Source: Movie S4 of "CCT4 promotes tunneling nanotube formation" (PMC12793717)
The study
The authors express tagged CCT4, a chaperonin subunit, in cultured mammalian cells. The GFP-tagged form is not incorporated into the chaperonin complex. They ask whether CCT4 is involved in forming tunneling nanotubes, membranous channels between cells, and examine the cytoskeleton.

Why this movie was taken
It belongs to the microtubule experiments (Fig. 4C). By its caption, it shows live mouse Neuro2A neuroblastoma cells co-expressing GFP-CCT4 and mCherry-EB1, a marker of growing microtubule ends, on a confocal microscope. It is a single panel of 10 frames; only red is evident in the frames supplied, presumably the mCherry channel. No labels, clock or scale bar are visible, and the interval is not stated. Identification is unsure: the file number and the text's movie numbering leave open Movie S3 (mCherry-CCT4 with GFP-alpha-tubulin, Fig. 4B, every 30 s for 5 min), in which case red would be CCT4. Changes between frames could also reflect focus.

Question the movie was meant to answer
Where is the EB1 signal in these cells, including any nanotubes, and does it change over time?

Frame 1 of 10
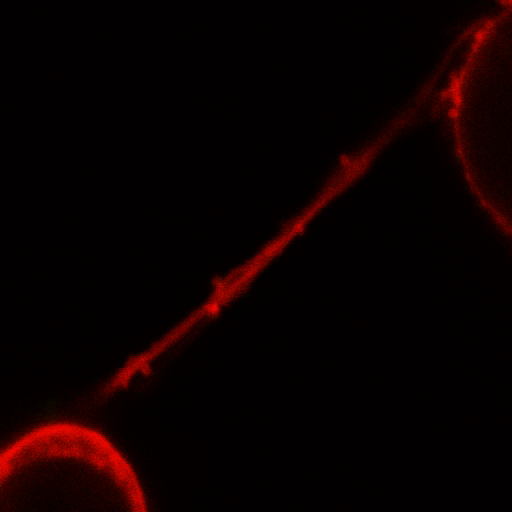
Two neuroblastoma cells appear to be linked by a long, straight process, probably a tunneling nanotube, though a thin neurite or a retraction fibre is not excluded. In other work, nanotubes form when one cell extends a protrusion to another or when touching cells separate, and they are built on actin; thicker ones may also hold microtubules that carry cargo. Retraction fibres matter here because GFP-CCT4 (CCTδ) promotes them in other mammalian cells (PMC6363620). EB1 binds the growing ends of microtubules, so it normally appears as short comets that travel with each tip and vanish when growth stops. The experiment asks whether microtubules are growing in these cells and their connection when GFP-CCT4, which stays outside the chaperonin, is expressed.

At the start, the process carries mCherry-EB1 along most of its length, with thicker stretches, short side spurs and one bright spot, but no clear comets. It meets the margin of one cell and fades to a blur before the other, probably by leaving the focal plane, so continuity there is unproven. One cell has a broad, strong peripheral band around a dark interior, possibly cytoplasm around a nucleus; its partner shows only a thin, knobby rim. Such continuous signal could be excess EB1, soluble or along microtubules. GFP-CCT4 is barely detectable: one faint patch without EB1 lies just outside the strongly labelled cell, too little to map the protein. One frame cannot show growth.

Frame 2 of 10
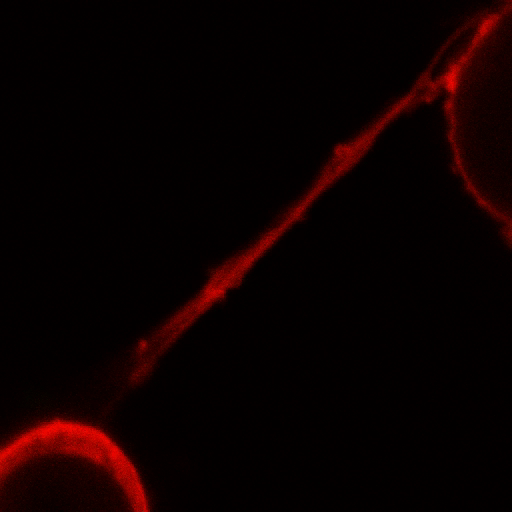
The connection stays nearly straight while most of it sways sideways, in the same direction as the branch point at the thin-rimmed cell; close to the strongly labelled cell it moves least, as expected of a process pivoting near an anchor. Its thickenings, spurs and brightest spot shift along with it by similar amounts and keep nearly the same order and spacing, so they look like local swellings rather than material travelling along it. None behaves like an EB1 comet. At an unknown and possibly long interval, though, individual growing tips could be missed, or hidden beneath the continuous signal.

At the thin-rimmed cell, the process now resolves more sharply into a fork, only hinted at before: one strand runs alongside the cell margin and a short one reaches its edge. Several attachments could spread the load. The side spurs have blunted or changed shape, perhaps through actin-driven membrane activity, which this marker cannot test. Near the strongly labelled cell the process broadens and then dims, but a very faint narrow strand continues to the margin. This favours a physical attachment, without showing an open channel.

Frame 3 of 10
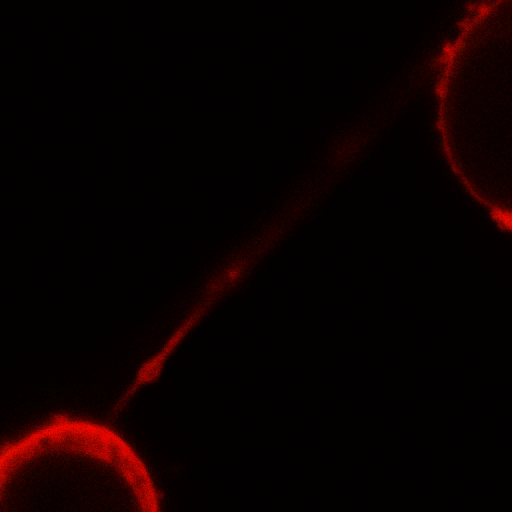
The connection most likely hangs at an angle between the two cells, so this optical plane catches its other end. The half toward the thin-rimmed cell dims and spreads to about twice its former width or more, but stays on nearly the same straight line up to that cell's margin, which argues for a focus change over retraction or loss of EB1. Toward the strongly labelled cell, a narrow strand now reaches the margin, so the process can be followed from cell to cell, in part as a blur. This supports a real attachment without proving an open channel. The broad end described in frame 2 was probably this strand and its swelling seen out of focus.

That spindle-shaped swelling sits on a thin strand, and in other work such bulges can hold organelles or vesicles. It lies close to where the broad end was, so there is no evidence that it travelled. A small bright spot farther along lies within the mid-process thickening already present in frames 1 and 2, so it is probably part of that thickening in a new section. Neither is identifiable as an EB1 comet. The thin-rimmed cell shows more surface knobs, possibly blebs or short protrusions newly in focus.

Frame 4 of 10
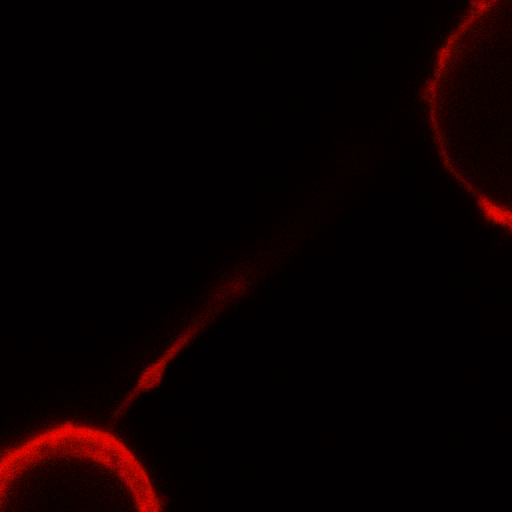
The swelling near the strongly labelled cell behaves as a fixed part of the connection. It keeps its spindle shape and almost the same distance from that cell's margin, while cell and swelling shift slightly together. An EB1 comet would be expected to move on or vanish as its microtubule grew or stalled. This persistence instead suggests a local widening filled with marker, perhaps around an organelle, though the contents are unseen.

The small spot farther along has blurred into a faint patch at nearly the same place, so it also gives no evidence of transport. The stretch beyond it has almost disappeared without any recoiling end or sagging strand, which fits the tilted process leaving the focal plane better than breakage. The thin-rimmed cell's outline has shifted toward its partner and its knobs look different; cell movement, surface activity and a new optical section are all possible. Microtubule growth remains unresolved.

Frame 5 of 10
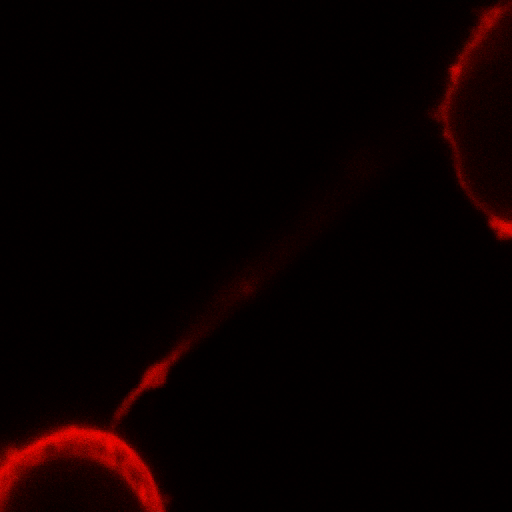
The connection is probably still intact and anchored at the strongly labelled cell, where the strand still meets the margin, more brightly than before and with a slight bow. Its far half has returned as a faint blur between the same two cells, which a broken process would not be expected to do, so this strengthens the focus explanation. The bow may mean that tension there is uneven or briefly relaxed. The thin-rimmed cell has moved mostly sideways to the connection, carrying its main knobs in the same order, and the blurred far half has swayed with it; this favours a shift of the whole cell over extensive surface remodelling.

The spindle-shaped swelling keeps its place, and the small spot beyond it has sharpened with little displacement, so neither shows transport or a growing tip. In the strongly labelled cell, small dark pockets stand out within the labelled band, probably organelles or vacuoles that exclude EB1. Much of the EB1 seems to be a diffuse cytosolic pool that could mask comets.

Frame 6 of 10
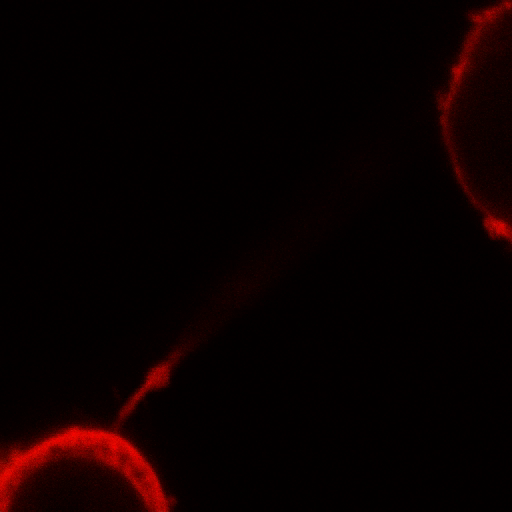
The connection stays anchored to the strongly labelled cell: its base, the swelling and the nearby cell margin shift together by a small, similar amount. The strand between base and swelling keeps about the same slight bow, so there is no clear change in tension. The swelling is somewhat more compact but has not advanced along the strand, so it still behaves as a local widening whose contents or membrane may be rearranging, not as a growing microtubule tip.

Beside the base, a very faint, thin filament has appeared, perhaps a second protrusion or one that has just entered the optical plane. The small spot farther along has been lost with the fading far half, which broadens as it dims. Because both have faded and returned before, defocus is likelier than transport or EB1 leaving a tip. On the thin-rimmed cell, one knob keeps its place while a neighbour sits farther along the margin and another projects more, which a whole-cell shift alone would not produce. Local membrane activity, probably actin-driven, or a new optical section could explain it.

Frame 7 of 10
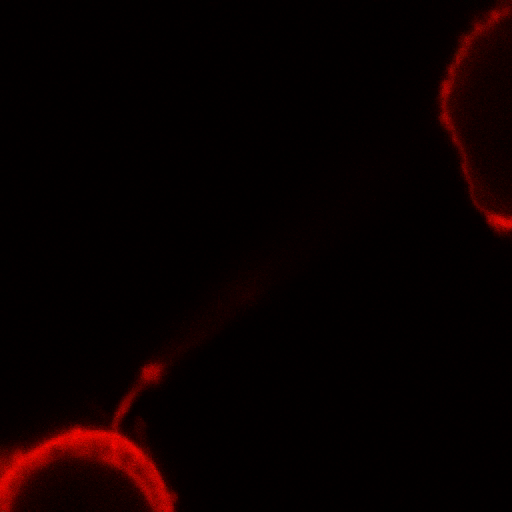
The connection has begun to bow as a whole, as if it had slackened. Its base barely moves and the swelling stays about the same distance away, but the swelling has swung sideways while the blurred stretch beyond appears to have swayed the other way, together with a small retreat of the thin-rimmed cell's margin. The process therefore probably flexes around its anchor rather than releasing. The swelling looks smaller and rounder, and the strand fades right behind it. Some contents may have rearranged, but a tilt out of focus would do the same, and it also makes the path of the far half less certain. Nothing has advanced like an EB1 comet.

A brighter streak crosses the cytoplasm just inside the base, between dark pockets. It could be microtubules entering the process, or simply cytoplasm squeezed between organelles. A faint stub on one side of the base may be a second protrusion, and the thin filament on the other side is still there but blurred and lies at a different angle. The thin-rimmed cell's margin has flattened on one stretch and become finely beaded, while its lower knob persists, suggesting cortical remodelling or a different optical section.

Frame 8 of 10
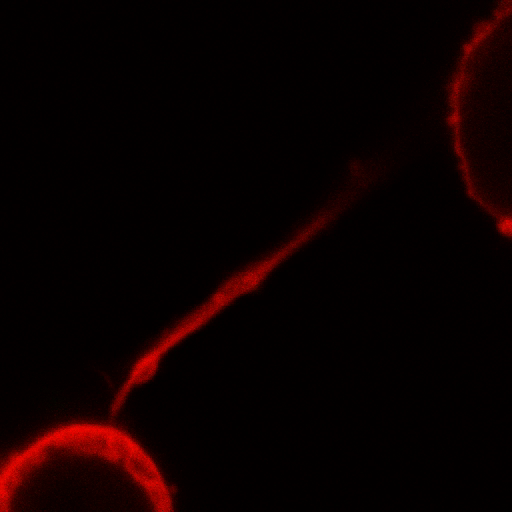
The connection is still continuous through its middle, since it returns to focus from near the strongly labelled cell to well past halfway. A broken process would not be expected to do this, so the earlier fading was mostly tilt or focus. Its near half has bulged farther to the side while its far half keeps its line, so the bow suspected in frame 7 is real and has deepened to roughly 3% of the process's length; it probably carries little tension now. The small, round swelling of frame 7 was therefore probably a partial section, not evidence that its contents had rearranged. The last bit at the base now dims, most likely by leaving the plane; the thin-rimmed end is only a faint blur.

The swelling bulges to one side, with brighter EB1 along the opposite edge continuing into the strand. This could be a cytoskeletal bundle passing an organelle that partly excludes EB1, though thicker cytoplasm there would look similar. The mid-process widening of the first frames is sharp again and holds two brighter patches, but one frame cannot tell cargo from local EB1 accumulation. EB1 remains continuous, without clear comets. The faint filament beside the base is clearer and now curved, so it may be a separate thin protrusion that moves.

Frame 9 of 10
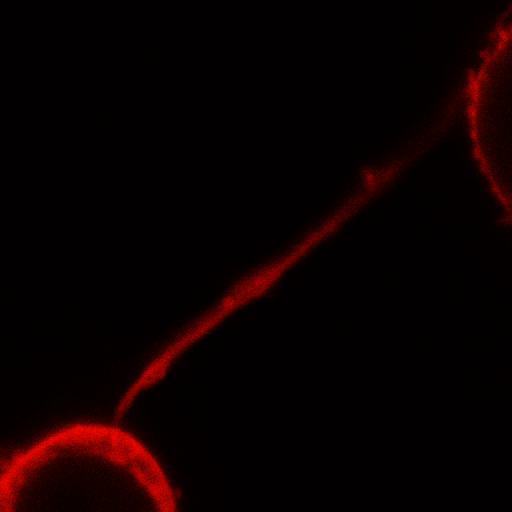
The connection now looks like one unbroken process spanning both cells: its base reaches the strongly labelled cell again, and its far end runs faintly to the margin of the thin-rimmed cell. As in frames 2 and 3, this supports physical continuity, though not an open channel, and here the path is clear for most of its length. The process sways sideways around its nearly still base, a little more toward the partner, and stays curved near the base. The partner's margin has drawn back, so that cell may be carrying the process with it, although a smaller optical section could mimic retreat.

The swelling and both brighter patches in the mid-process widening keep nearly the same separations, so neither patch shows any sign of transport or of being a growing microtubule tip. The bright edge along the swelling is less distinct, weakening the bundle idea from frame 8. EB1 remains continuous without clear comets; the faint filament beside the base has gone or left the plane.

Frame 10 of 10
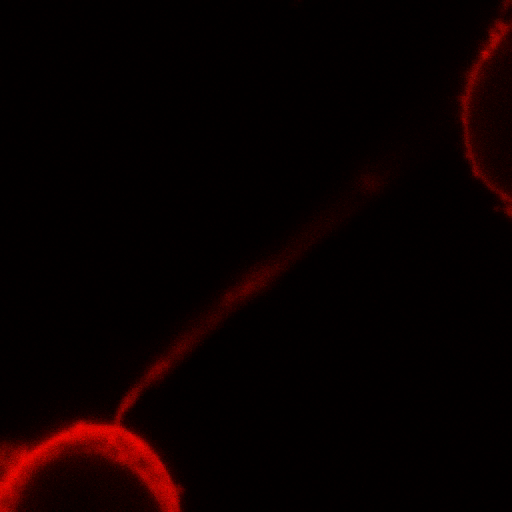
The connection stays attached to the strongly labelled cell and keeps its curved base, but most of it drops out of focus and its far end fades to a blur again. The partner's margin returns part of the way toward its neighbour, and the far end of the process sways back in the same sense by a similar small amount. This fits the partner carrying the process as it shifts, as suspected in frame 9; the partner's smoother rim shows that the optical section has changed too, so the two cannot be fully separated. The strongly labelled cell keeps its size while it edges sideways under the attachment. The remaining blur follows nearly the same path, with no recoil or loose end to suggest breakage.

The swelling, mid-process widening and far spur keep their order and approximate spacing, so these lasting features still look like parts of the process rather than moving cargo or growing tips. EB1 has been present along the process throughout, but without resolvable comets. Microtubule growth there remains untested, and the fluctuating signal cannot be read as EB1 loss.

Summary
Two neuroblastoma cells appear to be joined by a long, thin process, probably a tunneling nanotube, though a neurite or retraction fibre is possible; GFP-CCT4 promotes retraction fibres in other cells (PMC6363620). Nanotubes are usually built on actin, and thicker ones can contain microtubules, whose growing ends EB1 marks. The interval is unstated, so times are frame numbers.

In frame 1 the process carries EB1 along most of its length but blurs before the strongly labelled cell. A fork at the thin-rimmed partner is clearest in frame 2. From frame 3 a swelling near the strongly labelled cell is sharp. Between frames 3 and 7 the far half dims and its blur spreads to about twice to four times its former width; in frames 8 and 9 it sharpens again, which fits a tilted process leaving the optical plane better than breakage. It can be traced between both cells, partly as a blur, in frames 2, 3 and 9. The process also pivots about its base: its far end sways as the partner's margin shifts, and from frame 7 it bows, its sideways deviation rising from about 1% to about 3% of its length in frames 8 and 9. The strongly labelled cell edges sideways by roughly a fifth of its diameter over the movie, part of which could be field drift. In frame 10 the process remains attached, although most of it is blurred.

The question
The movie answers this partly. EB1 lies in the cytoplasm of the strongly labelled cell, in the thin rim of its partner and along the process; frames 1, 2, 8 and 9 show this best. Both dark interiors exclude most EB1, probably because they are nuclei. Signal in the process changes strongly (weakest in frames 6 and 7, much restored in frames 8 and 9), but mainly through focus, so this cannot be read as EB1 loss or gain. The swelling, mid-process widening and far spur stay in the same order and at nearly the same spacing, the swelling-to-spur distance within about 3% of its mean. By contrast, in the companion nanotube with tubulin and CCT4 (Movie S3) a bright particle clearly travels along the tube. No frame shows clear comets, but microtubule growth is unresolved: axonal studies sample such tips every 1–2 s (PMC8284659), and if this movie shares Movie S3's 30 s interval, comets could not be followed. GFP-CCT4 is barely above background and there is no matching control, so an effect of CCT4 cannot be judged.

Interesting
1. A swelling persists near the base in frames 3–10, and a widening with spurs lies at the same place in frame 1. It may hold an organelle beside a cytoskeletal bundle. I am fairly sure it persists, but unsure of its contents. Fast z-stacks with mitochondrial, lysosomal and tubulin labels, or correlative electron microscopy, could test this.

2. The process goes from nearly straight to bowed from frame 7 while its base stays attached. It may lose tension as the cells shift, but tilt or drift could contribute. My confidence is moderate. Volumetric imaging, laser cutting to measure recoil, and actin or myosin inhibition would separate these.

3. The fork in frames 1–2, the faint filament beside the base in frames 6–8 and the stub there in frame 7 could be extra attachments or exploratory protrusions. Confidence is low, because each is faint or focus-dependent. Membrane and actin labels in three dimensions would show whether they contact a cell; photoactivating a soluble protein in one cell would test whether the main process is open.

